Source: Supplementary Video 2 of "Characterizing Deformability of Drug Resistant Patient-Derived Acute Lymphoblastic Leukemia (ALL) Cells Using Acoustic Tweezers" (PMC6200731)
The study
The authors use single beam acoustic tweezers, a focused 30 MHz ultrasound transducer, to exert force on single suspended pre-B ALL cells from patients. They compare untreated cells with cells that survived chemotherapy, scoring each cell by its outlined area with the sound on relative to its original area.

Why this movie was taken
It is the example of a treated cell; Supplementary Video 1 is the untreated counterpart. The cells are LAX56, cultured on mouse OP9 stromal cells for 7 days with vincristine, dexamethasone and L-asparaginase, then harvested and resuspended in buffered saline with 2% serum. Imaging is label-free transmitted light on an inverted microscope, 10X objective, in grey; there is no fluorescent marker. Single panel. The red arrow marks the tested cell. Printed text gives the generator voltage and acoustic pressure, from 0 mV (0 MPa) to 70 mV (0.855 MPa); the protocol uses 10 mV steps. No clock is printed and the frame interval is not stated. Scale bar 15 µm.

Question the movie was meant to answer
What, if anything, happens to the shape, size and position of a treated cell as the acoustic pressure is changed?

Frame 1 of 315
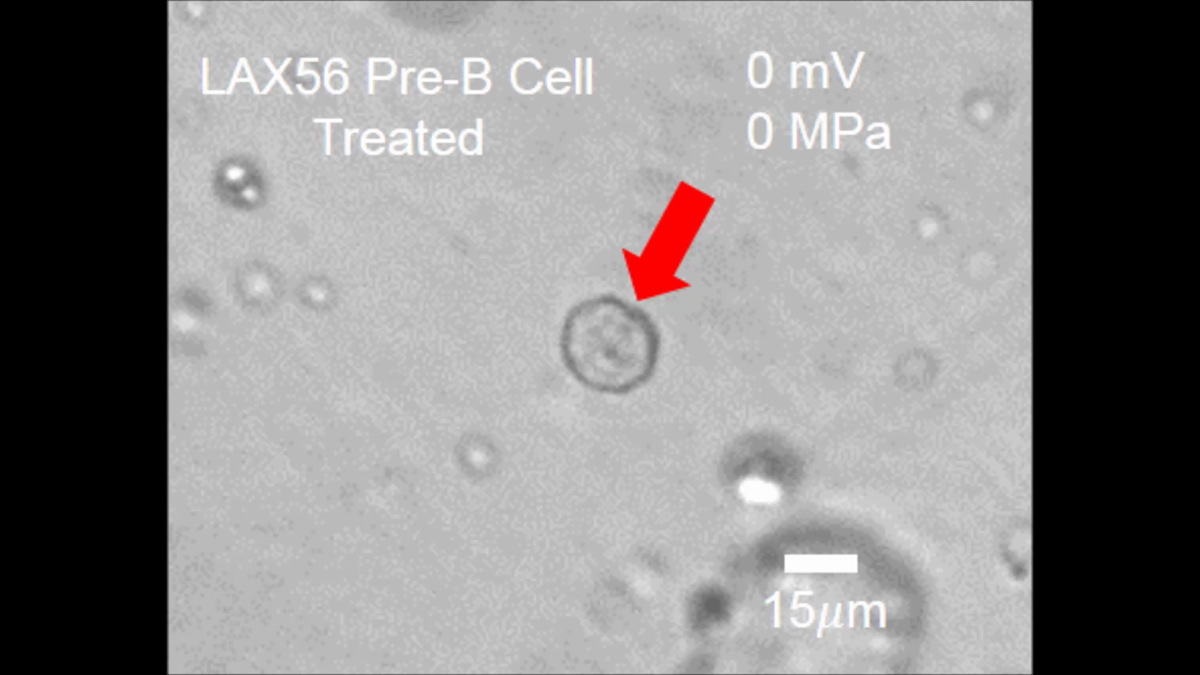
The arrowed cell is a patient-derived leukemic B-cell precursor that survived a week of vincristine, dexamethasone and L-asparaginase on stromal support, and it is now at rest with no sound applied (0 MPa). It is nearly round with a continuous, sharply defined margin and a mottled interior, as expected of a detached lymphoid cell whose cortical actin and membrane tension pull the surface toward a sphere. A shallow hollow, just under 1 µm deep, already indents the margin beside the arrow, so the cortex is not perfectly even before loading. The cell spans about 20 µm, large for a lymphoblast. Vincristine blocks microtubule assembly and can leave survivors enlarged or polyploid, but one unlabelled cell cannot show that this happened here.

In blood cells generally, resistance to deformation comes from the cortex beneath the membrane, the cytoplasm, and a nucleus that in lymphoblasts fills most of the cell. The focused beam will press on this composite: a soft cell should flatten and widen its outline, whereas a stiff one should hold its area. The beam may also pull the whole cell toward its focus, so movement must be judged separately from deformation. The intact outline suggests a viable cell, though transmitted light alone cannot prove it. Smaller round bodies nearby are probably debris or out-of-focus cells. This frame sets the baseline area and position.

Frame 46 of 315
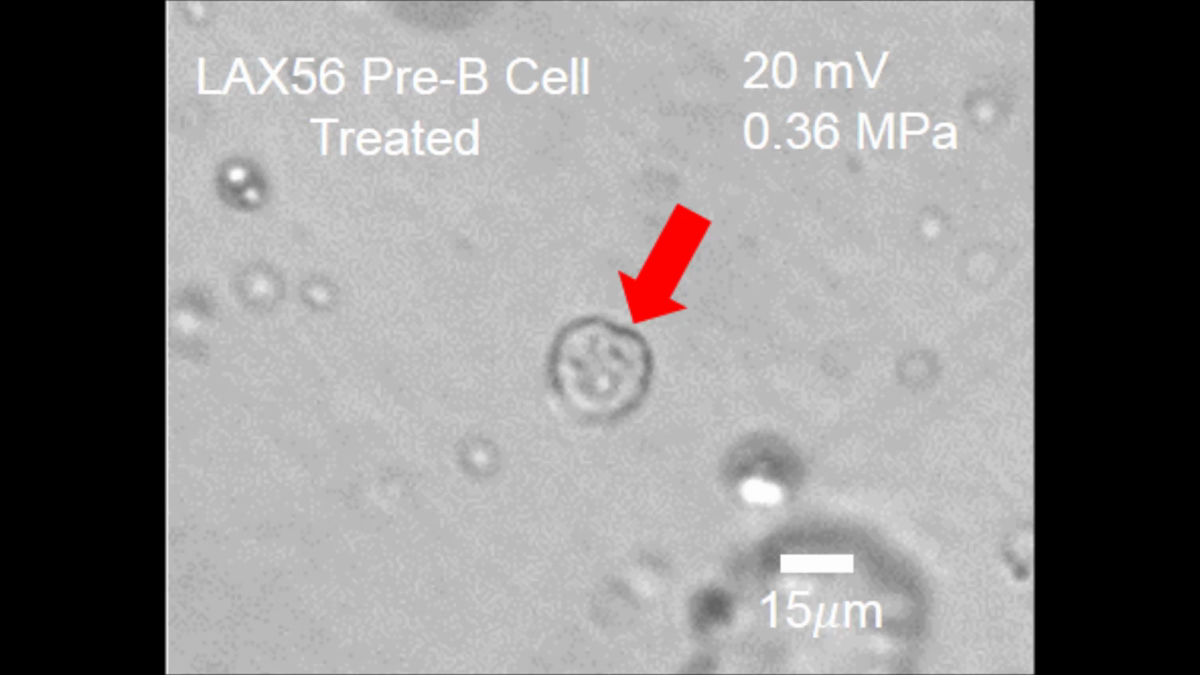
The treated cell is now under load at 0.36 MPa, and it both moves as a whole and widens. Its centre lies about 5.4 µm from the resting position while the bodies around it stayed put, so stage drift or bulk flow is unlikely. The radiation force is probably drawing it toward the beam axis, and the displacement shows that it is not firmly attached to the substrate. The movie gives one still image per pressure and omits the 10 mV step, so the path and speed between the two states are unseen.

The outline is about a tenth wider, which makes its area nearly 20% larger. Travel alone need not do this: in the companion movie an untreated cell moved 9-10 µm at the same step with about 3% more area. The cortex is therefore probably yielding. The hollow beside the arrow was already there at rest, so it is not a response to the sound.

The interior granules or nuclear folds no longer match the resting pattern, and the far margin has blurred. The cell may have rolled, tilted or changed height, which could inflate the traced area. The surface remains continuous, with no bleb or rupture. Displacement is secure; flattening is likely but not separated from a change of focus.

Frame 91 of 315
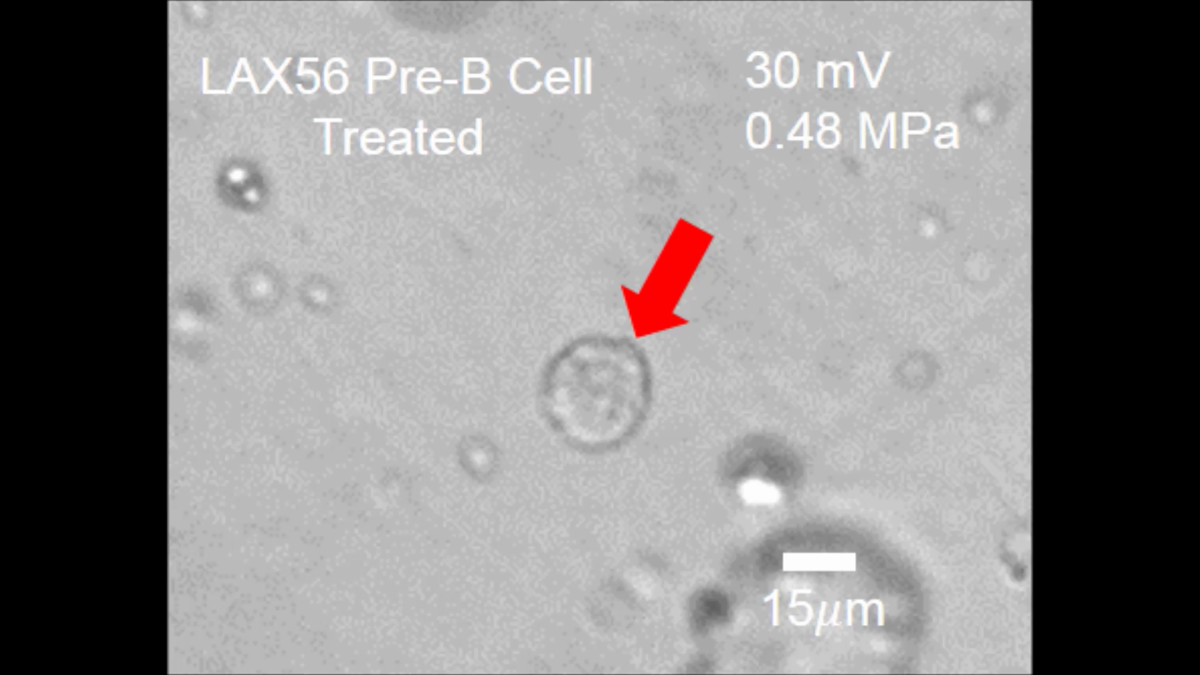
The treated cell has moved further as the pressure rises to 0.48 MPa, and its outline widens more convincingly. It lies about another 5 µm along while neighbouring bodies held their places, so the radiation force has probably moved it against fluid drag.

Its traced area is about 20% larger than at 0.36 MPa, with slightly more extension along the direction of travel. The hollow beside the arrow has largely filled out and the margin there now stands slightly proud, which would fit the cortex being pushed outward as the cell flattens. Cytoplasm is nearly incompressible, so flattening would push material sideways, using spare membrane held in folds and microvilli rather than much true stretch.

The rim and interior mottling have softened while neighbours look equally sharp, so the cell has probably changed height, tilted or thinned, and part of the gain may be optical. Deformation is therefore better supported than before but not proven. The margin remains continuous, with no bleb.

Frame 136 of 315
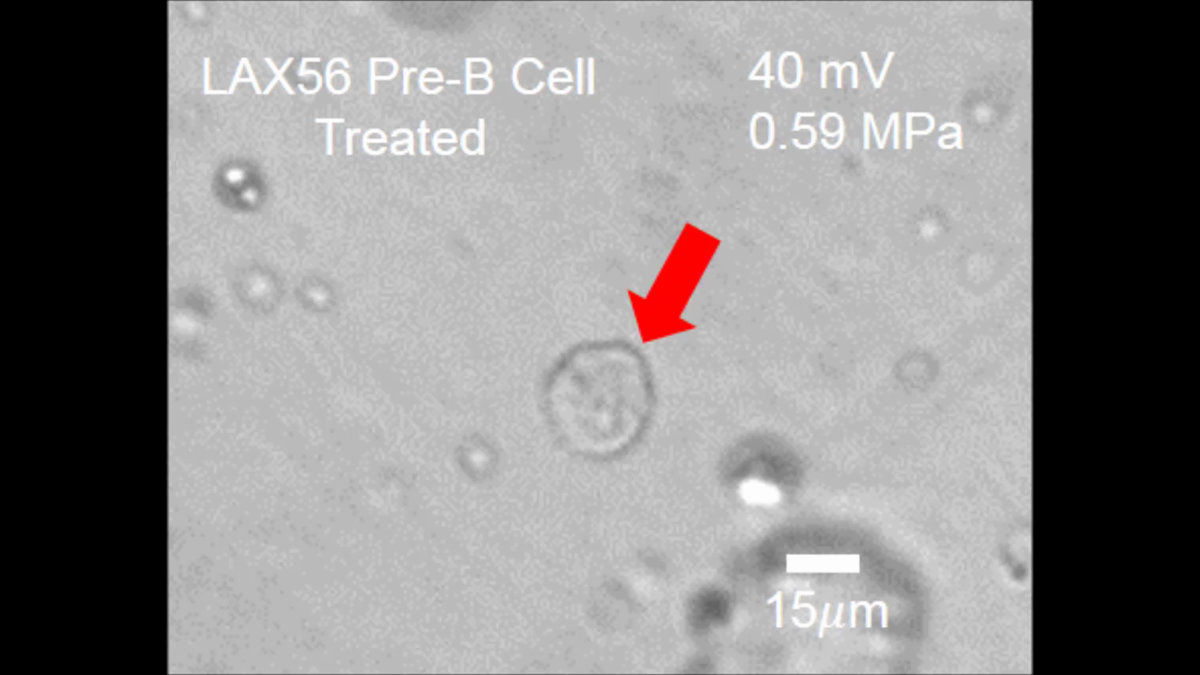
The treated cell is displaced much less by this step to 0.59 MPa. Its centre lies only about 1.5 µm further on, against about 5 µm for each of the two earlier pressure steps, while neighbouring bodies stayed put. It is probably nearing the beam axis, where the sideways pull falls toward zero, although contact with the dish could also be holding it. Each pressure is shown as one still, so this is distance per step and not speed.

The cell also spreads less: its area grows about 5-7%, near tracing error, against about 20% in the step before. Radiation force generally scales with pressure squared, and by that rule the added force was slightly larger this time. The easily taken-up slack may have been used, or an optical contribution to the earlier gain may have ended.

The margin beside the arrow has straightened and meets the adjacent side at a blunt shoulder about 1 µm proud of a circle. Uneven cortical yielding could cause this. Part of the interior mottling keeps its place, so a large roll is less likely, although a small tilt is possible. The opposite margin is fainter, probably from tilt or height change, yet remains traceable without a bleb.

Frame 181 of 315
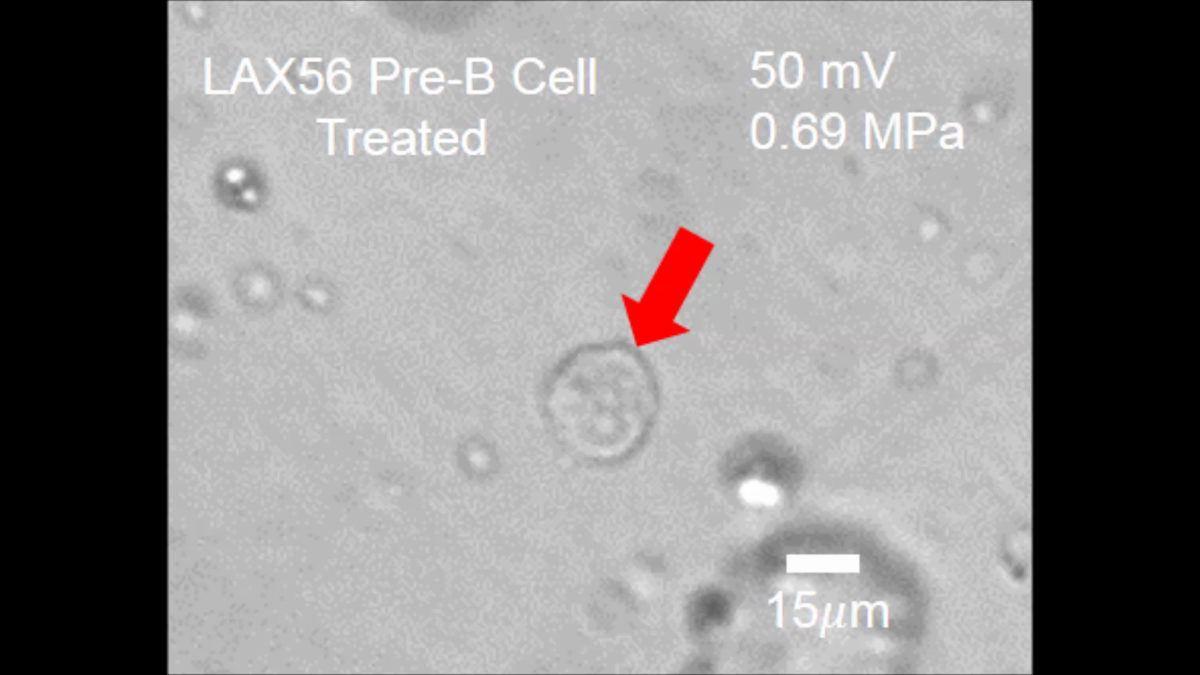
The treated cell spreads a little further at 0.69 MPa while its centre moves less than 1 µm, so this step separates deformation from transport better than the earlier ones. Its outline grows by about 8% in area, much the same as the 5-7% of the previous step, so the cell is yielding gradually and not pausing and then giving way. The flank on the arrow's side moves outward most, by about 1.4 µm, and the lower margin by about 1 µm, while the margin facing away from the direction of travel hardly moves. An evenly widening cell whose centre also drifts slightly would look much like this.

The dark patch and central bright granule keep their relative places, and the interior pattern as a whole matches the previous step with no detectable rotation, which makes a large roll unlikely. The blunt shoulder beside the arrow persists at about 1 µm proud of a circle. It is more likely a stable feature of this cell's cortex or contents than a brief response to load.

The rim is slightly paler, so a height change could still account for part of the gain. The margin shows no bleb or rupture; whether the spreading is elastic will depend on recovery when the force falls.

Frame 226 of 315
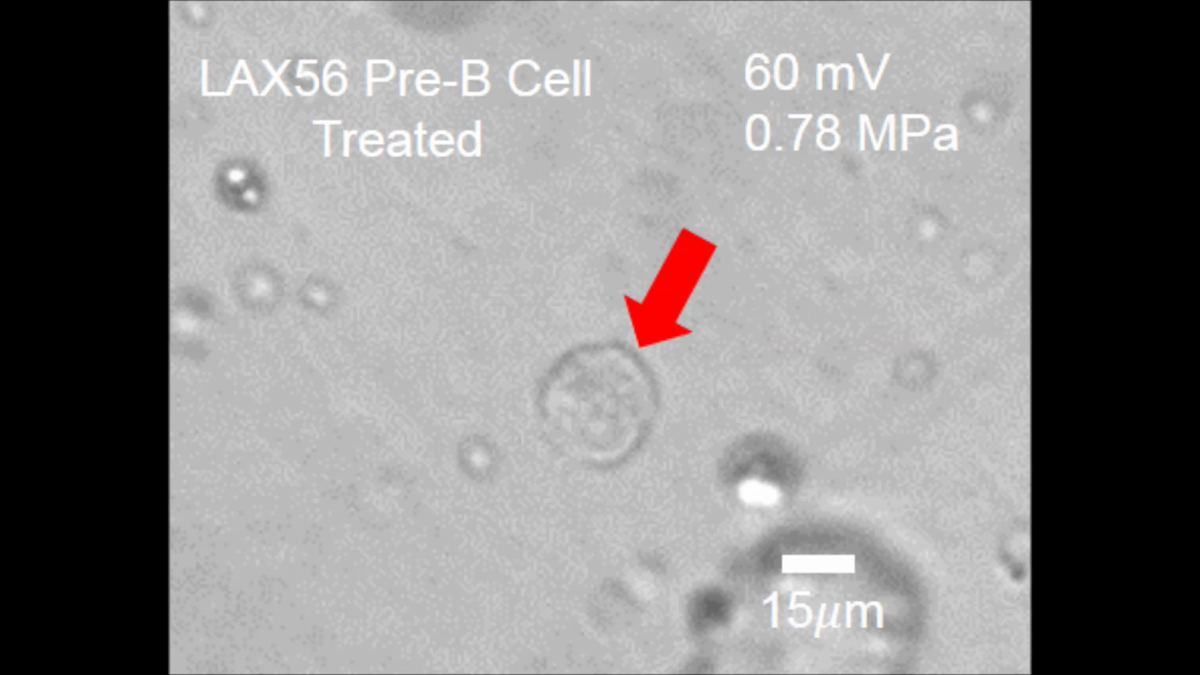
The treated cell spreads again at 0.78 MPa while its centre shifts by less than 1 µm, so added pressure is producing deformation rather than transport. Its outline grows roughly 5-7% in area. The margin beside the arrow stays put while the opposite flank and the lower side each move outward by about 1 µm. In the last step the flank on the arrow's side moved most, so there is no fixed side that yields. Even widening combined with a slight drift of the centre explains both patterns without a local hold or a softer region of cortex.

The contour stays close to round with the shoulder still present, and the mottling and rim are paler. A thinner cell would probably look like this, with cytoplasm displaced sideways and folded membrane taken up, but defocus would do the same. The cumulative gain since rest, about 70-75% of the original area, is harder to explain by optics alone, although neighbouring bodies that look unchanged exclude only a general focus shift, not a change in this cell's own height. The gain shows no clear plateau, and the margin shows no bleb or rupture.

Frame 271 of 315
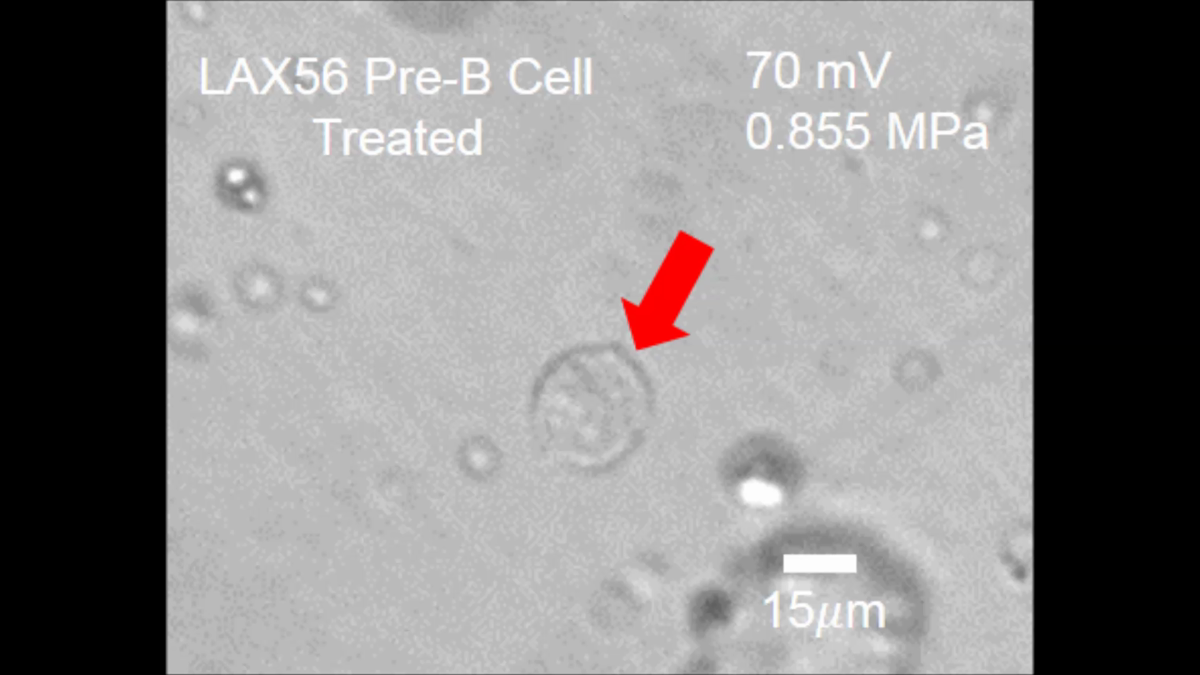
The treated cell is under the highest pressure of the series, 0.855 MPa, and it spreads only slightly more while its centre shifts about 1.5 µm. Its outline grows roughly 3-4% in area, within tracing error. Radiation force generally scales with pressure squared, and by that rule this step adds nearly as much force as the last one, yet the gain is only about half to two-thirds as large. That could be an early sign that spare membrane or cortical slack is running short, but one step this close to error cannot establish stiffening or a limit.

Both flanks shift together in the direction of travel, including the margin beside the arrow, while neighbours stay put, so no firm attachment is holding the cell there. The shoulder beside the arrow remains.

A dark diagonal streak now runs through part of the interior, where a less defined dark patch lay in the previous step. Most of the mottling still matches that step after a turn of less than 10 degrees, so a large roll is unlikely; a nuclear fold, compressed cytoplasm or refocusing could sharpen the patch into a streak. The rim is faint along the lower side, probably from tilt, but nothing protrudes or leaks, so rupture is not supported.

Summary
This leukemic B-cell precursor, which survived a week of chemotherapy, behaves as a soft, weakly held body: the acoustic force moves it and probably flattens it. Cortical actin, membrane and the nucleus should resist that force, but none is labelled. At rest (frame 1) the cell is nearly round, about 20 µm across, with a shallow hollow beside the arrow. By 0.48 MPa (frame 91) it has travelled about 10 µm, probably toward the beam axis, and its area is already about 43% above rest. Later steps move it less, adding about 3-4 µm by frame 271, and widen it less, by 5-8% at most steps and 3-4% at the last. At 0.855 MPa the outline is roughly 75-85% above resting area. Most travel and more than half of the spreading therefore occur together in the first two steps shown, and slower spreading continues after travel has nearly ended. A blunt shoulder replaces the hollow by 0.48-0.59 MPa and persists. The margin shows no bleb or rupture, although its lower side becomes faint. The movie holds one still per pressure and skips 10 mV, so rates and within-step behaviour are unknown. No unloaded image follows the loading, so recovery is unknown.

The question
As pressure rises, the treated cell shifts about 14 µm in total, enlarges its outline by roughly 75-85%, and stays broadly round with a lasting shoulder. Displacement is clear because neighbouring bodies stay put. The enlargement appears at every step with two ways of tracing the margin, but some of it may be optical, since the rim pales steadily while neighbours stay sharp. The untreated companion cell is a useful contrast: it moves about 18 µm through the same steps, its area rises by only about 10%, and its dark rim keeps its contrast. Travel alone therefore does not enlarge the outline. In other work with a 30 MHz acoustic trap, cancer cells widened with pressure whereas stiff polystyrene beads did not (PMC4897707), which supports real deformation. Whether the strain is elastic is untested. One treated and one untreated cell, differing in starting size and focus, cannot show that treatment altered stiffness; that needs many cells.

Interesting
First, the cell may hold a large membrane reserve. If it flattened at constant volume, the measured spreading would need roughly 14-18% more surface and would nearly halve its thickness, while lipid bilayers usually rupture after a few percent stretch. Unfolding could supply the area: B cells carry microvilli (PMC7516127), and in neutrophils surface wrinkles were estimated to hold about 150% extra membrane (PMC5575107). Confidence is moderate; side-view or confocal imaging with a membrane-tension probe would test it.

Second, the response per unit force seems to fall. If force follows pressure squared, the steps shown add roughly equal force, yet each step after 0.48 MPa widens the cell less than half as much as either of the first two. Slack membrane or a soft cortex could yield first and the nucleus resist later, or a height change during early travel could have inflated the first gains. Confidence is low to moderate; stepping the pressure after centring the cell in the beam would separate these. The apparently one-sided spreading needs no soft patch or local adhesion, since even widening with a drifting centre accounts for it.

Third, the interior mottling changes most between rest and 0.48 MPa, then largely keeps its layout from 0.59 MPa on. A large roll is thus plausible early but unlikely during later spreading. The final dark streak (frame 271) grows out of an earlier dark patch; it could be a nuclear fold, which would suggest that load reaches the nucleus, or a small tilt. Confidence is low; a DNA dye plus a surface bead would distinguish them, and DNA content would also test whether this large survivor is polyploid.

